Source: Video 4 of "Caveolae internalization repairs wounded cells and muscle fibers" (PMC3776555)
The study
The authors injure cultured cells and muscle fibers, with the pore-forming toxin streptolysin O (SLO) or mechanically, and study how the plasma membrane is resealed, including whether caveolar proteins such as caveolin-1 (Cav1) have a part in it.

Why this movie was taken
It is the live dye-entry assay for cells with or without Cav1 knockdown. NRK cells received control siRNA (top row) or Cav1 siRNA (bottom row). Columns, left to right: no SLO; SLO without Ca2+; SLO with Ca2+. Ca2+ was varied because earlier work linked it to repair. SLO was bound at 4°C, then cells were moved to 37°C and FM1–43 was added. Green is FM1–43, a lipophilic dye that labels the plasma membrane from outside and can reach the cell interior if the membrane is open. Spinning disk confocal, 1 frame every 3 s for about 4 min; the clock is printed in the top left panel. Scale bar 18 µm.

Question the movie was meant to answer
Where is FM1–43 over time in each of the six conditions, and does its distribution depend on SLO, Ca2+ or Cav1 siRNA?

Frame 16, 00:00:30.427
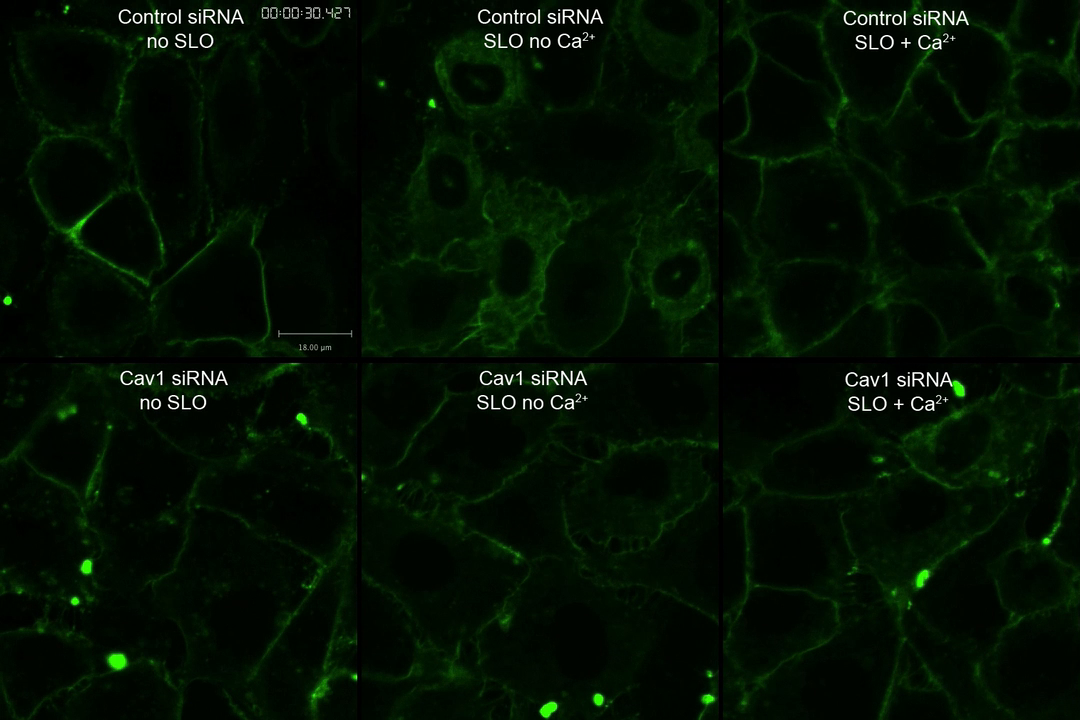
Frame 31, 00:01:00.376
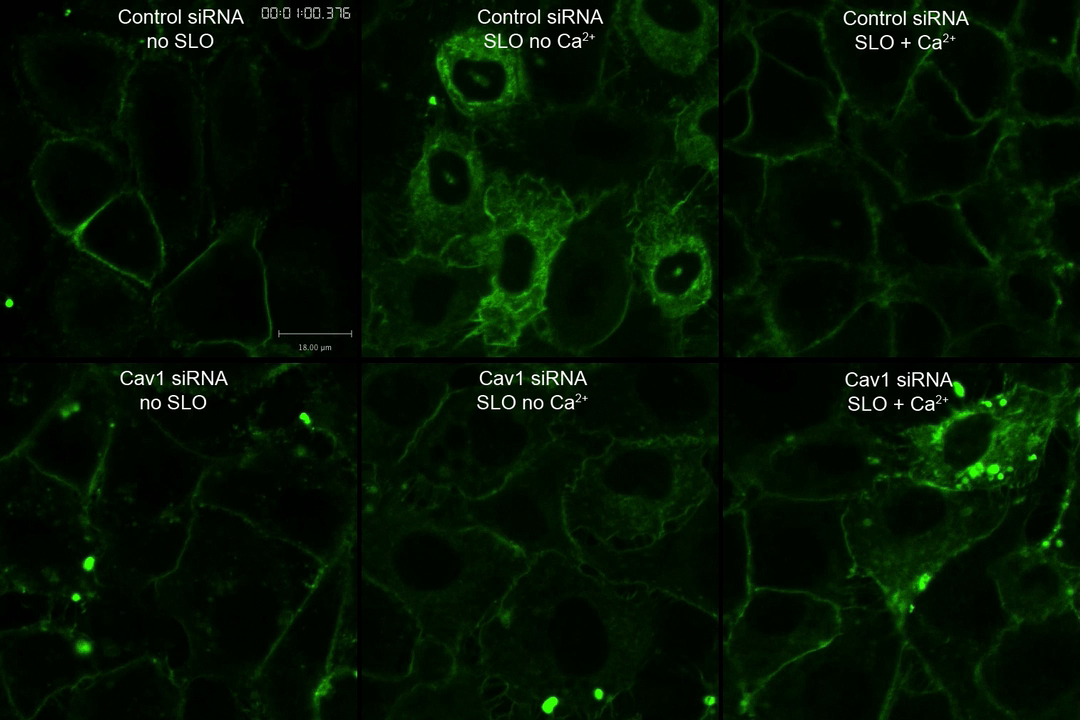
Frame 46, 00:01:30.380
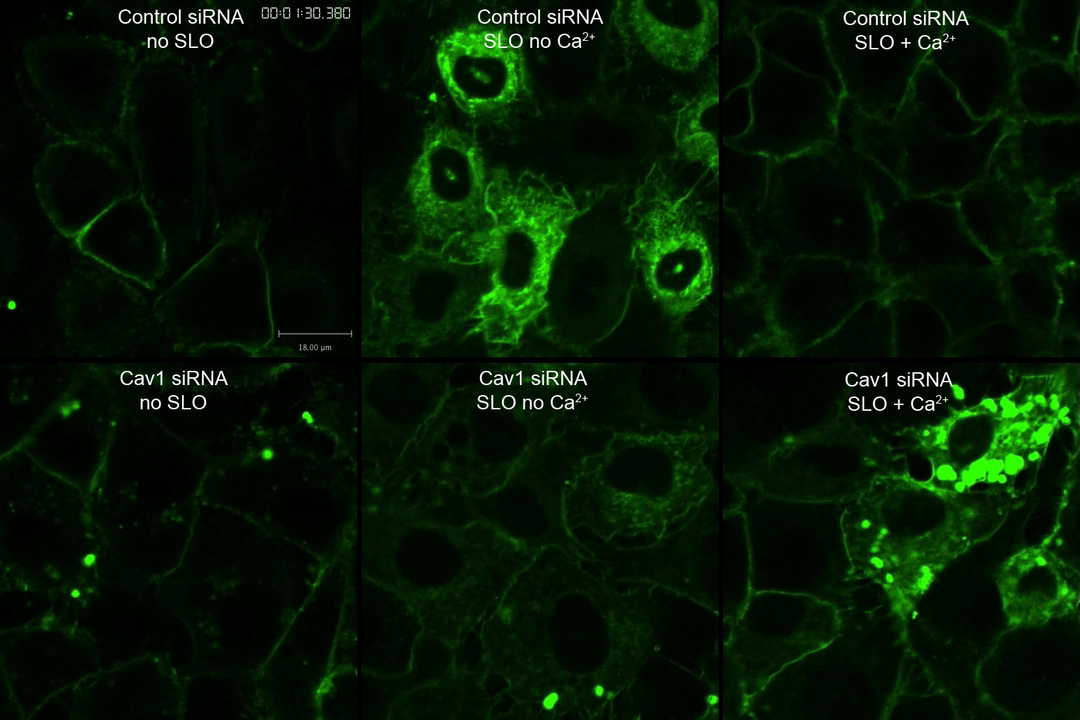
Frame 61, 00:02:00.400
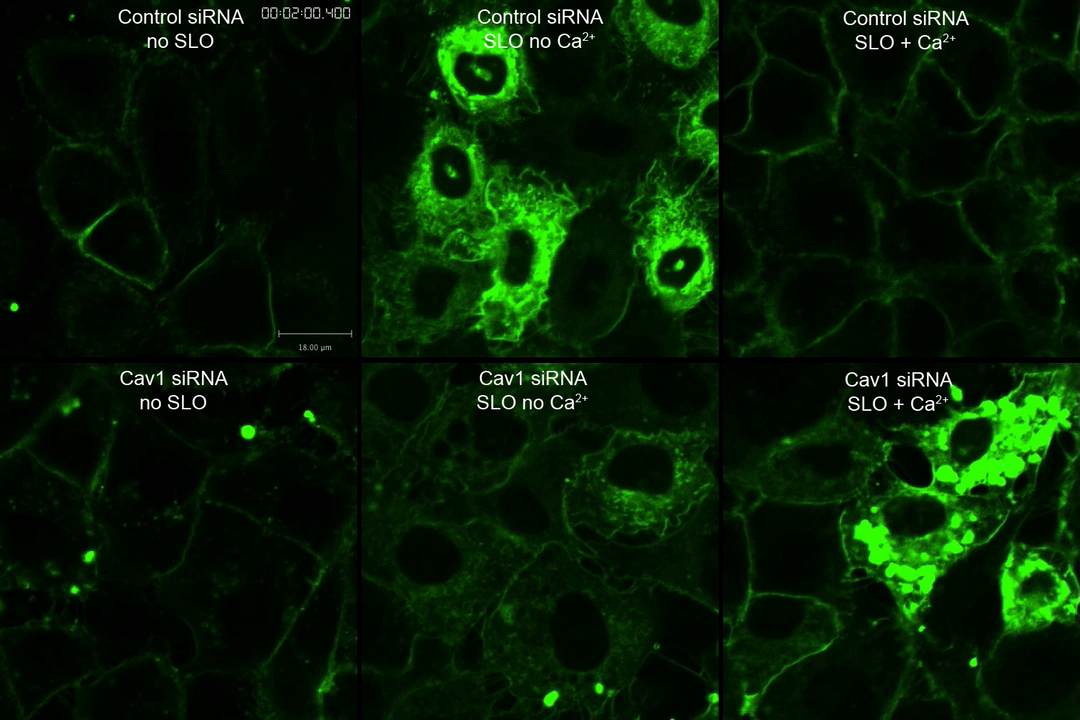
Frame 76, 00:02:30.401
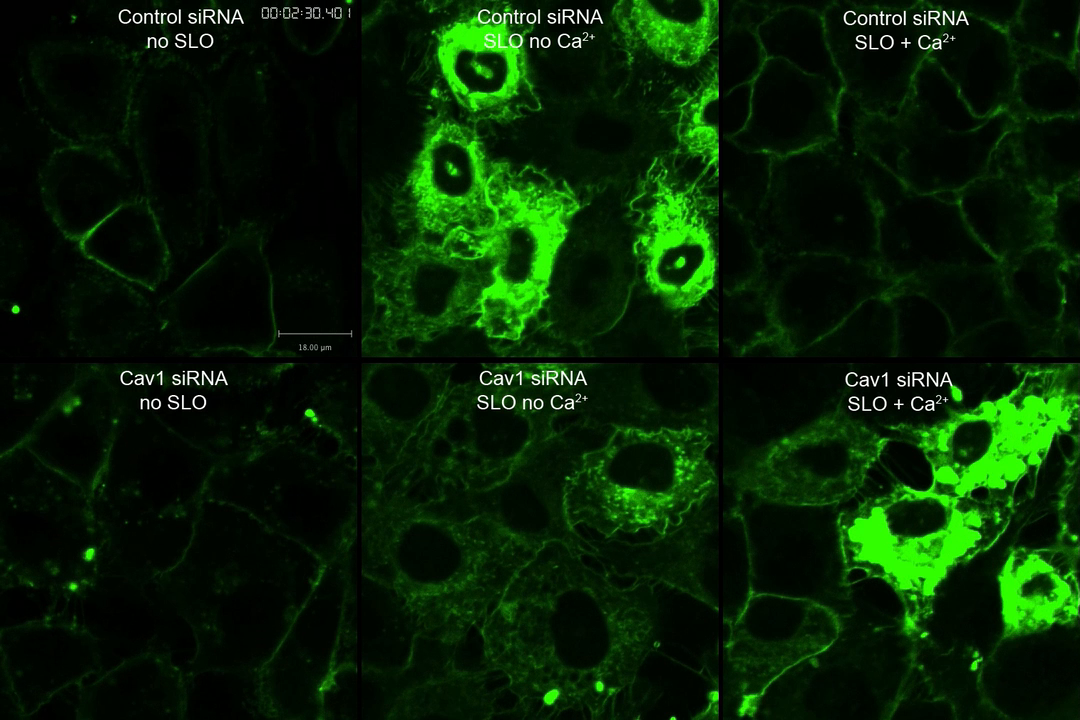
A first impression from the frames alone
Round bodies stain before the internal mesh, suggesting a separate loading route. In this cell discrete round bodies become bright (about 0:54-1:30) while the cytoplasm around them is still only faintly stained. They then multiply, many toward the cell's free edge, and crowd around the nucleus. In permeable control cells without Ca2+ the order differs: a mesh stains broadly and large bodies do not appear. Simple dye diffusion through open pores should stain all accessible membranes gradually. Bodies that lead the mesh may be endocytosed or surface-connected membrane, swollen lysosomes, or compartments with unusually high dye affinity. If they are endocytic, the knockdown cell is attempting Ca2+-triggered membrane removal that enlarges or stalls rather than having no repair response.

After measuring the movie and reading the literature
Leaky cells with calcium show flaring round bodies
In three fast-leaking caveolin-1-depleted cells in calcium, faint internal staining came first and then round spots up to about 3 micrometres wide flared within seconds, while in cells leaky without calcium such sudden flares were rare.

What cannot be tested here comes first. The movie has no organelle marker, fluid tracer or endocytosis block, and no unresealed cell that has both calcium and caveolin-1. What the bodies are, and whether calcium or caveolin-1 loss causes them, is therefore inference.

The bodies are real but the claimed order is wrong. In the second leaking cell the cytoplasm stains first: median non-body signal more than doubles by 54 s, before a new body is detected. At 30 of 30 brightening sites the local mesh was already above its starting level. The bodies then overtake it. One site equals its surroundings at 39 s (15/15) and is 241/35 at 87 s, while at most 1% of the cell is saturated. Half of the sites, 15 of 30, had no clear earlier contrast; 8 were intermediate and 7 already bright. Four tracked bodies barely moved, and four of four profiles were filled.

Three of five leaking cells in this panel show many such events; the two slow leakers show 0 and 2. Absolute steps number 149 here, 0 in control cells without calcium and 3 in Cav1-depleted cells without calcium. That contrast shrinks in a test independent of display scale: 20, 24 and 7 in the three cells, 1 and 8 in the two whole no-calcium panels, and 13 false or debris events in an unpermeabilised panel. Late blob counts overlap between conditions, and small puncta brighten gradually in a no-calcium cell. The supported claim is narrow: abrupt body brightening is concentrated in three fast-leaking, Cav1-depleted, calcium-exposed cells of one field.

Uniform slow filling of fixed membranes does not explain the blank sites, so the first reader's doubt was useful. But dye was already inside, so the argument for a separate endocytic route mostly falls away. I favour internal membranes rounding up, swelling or being breached in cells that failed to reseal (about 50%). Endocytic clusters (25%) and pre-existing compartments (15%) remain open.

The paper reports total dye influx as failed repair. Figure 6B shows a lumpy mass, apparently from the same field; Figure 7 repeats the assay under dynamin loss without comparable bodies at its resolution; Figure 13 models fused caveolae. Nearest other opened work is tubular endocytosis in Cav1-null cells. I found no report of the switching, in a limited search. Markers for ER, mitochondria and Lamp1, with a fluid tracer, in unresealed cells with and without Cav1 would decide.

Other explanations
1. Endocytic or surface-connected membrane (first reader), about 25%. For: the source paper cites large irregular endocytic vesicles at 4-5 min after SLO and predicts large compartments from fused caveolae; Cav1-null fibroblasts use a tubular endocytic pathway. Against: its main argument, bodies before mesh, fails (30 of 30 sites already stained); no inward movement in the 4 tracked; filled and brighter than plasma membrane. Clusters of vesicles below resolution would escape the last two.
2. Pre-existing high-affinity compartments (lipid droplets, lysosomes) that load more dye, about 15%, raised because 7 of 30 sites were already >=2x mesh, 8 intermediate, and (522,867) rose smoothly. Against: 15 of 30 had no clear excess while the mesh was stained.
3. Faster leak alone, with the same final shape in all leaky cells: about 8%. For: overlapping late blob counts, 2 of 5 slow +Ca2+ cells without bodies, puncta in a check. Against: heavily leaking control no-Ca2+ cells brighten gradually (0 absolute, 1 scale-free event).
4. Out-of-plane blebs or display artefact: about 2%. Order holds before saturation; drift about 1 px.

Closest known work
Nearest: PMC3776555 (source, opened, passages and figures): same movie and assay; reports the dye influx and shows a lumpy mass in Fig. 6B; cites Idone et al. 2008 for large irregular endocytic vesicles (that paper was not opened; a check was a wrong id guess). Left as new: the order (mesh, then bodies) and sudden site-by-site brightening in 3 cells.
PMC7725609 (opened, passages): Cav1-null fibroblasts keep a tubular endocytic route and reseal less well. Tubules and propidium iodide; no FM1-43 match.
PMC3839538 (opened, abstract and digest): Ca2+-triggered massive endocytosis through mitochondrial transition pores in BHK cells; not toxin injury.
PMC10667805 (opened, passages): SLO, endocytosis and total FM dye entry; no such bodies in the passages.
PMC3931818 (opened, passages): microvesicle shedding and lysosomal repair after SLO; no FM1-43.
PMC8688924 (search hit only): high Ca2+ swells mitochondria; a lead.

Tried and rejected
Bodies-before-mesh: rejected (30 of 30 sites already stained). 'Absent without Ca2+': narrowed, because the scale-free test gives 1 (control) and 8 (Cav1) events without Ca2+ and 13 in the Cav1 no-SLO panel. Static blob shape as a discriminator: rejected (late counts 7, 9, 8). Automatic candidate list mixed bodies with membrane spots and debris; the step counts were not all hand-checked and may count one growing body twice. Contact spread: not found in cell 2, weak in cells 1 and 3. Hollow vacuole: not supported in 4 of 4 profiles. Movement 'toward the free edge' was not quantified.

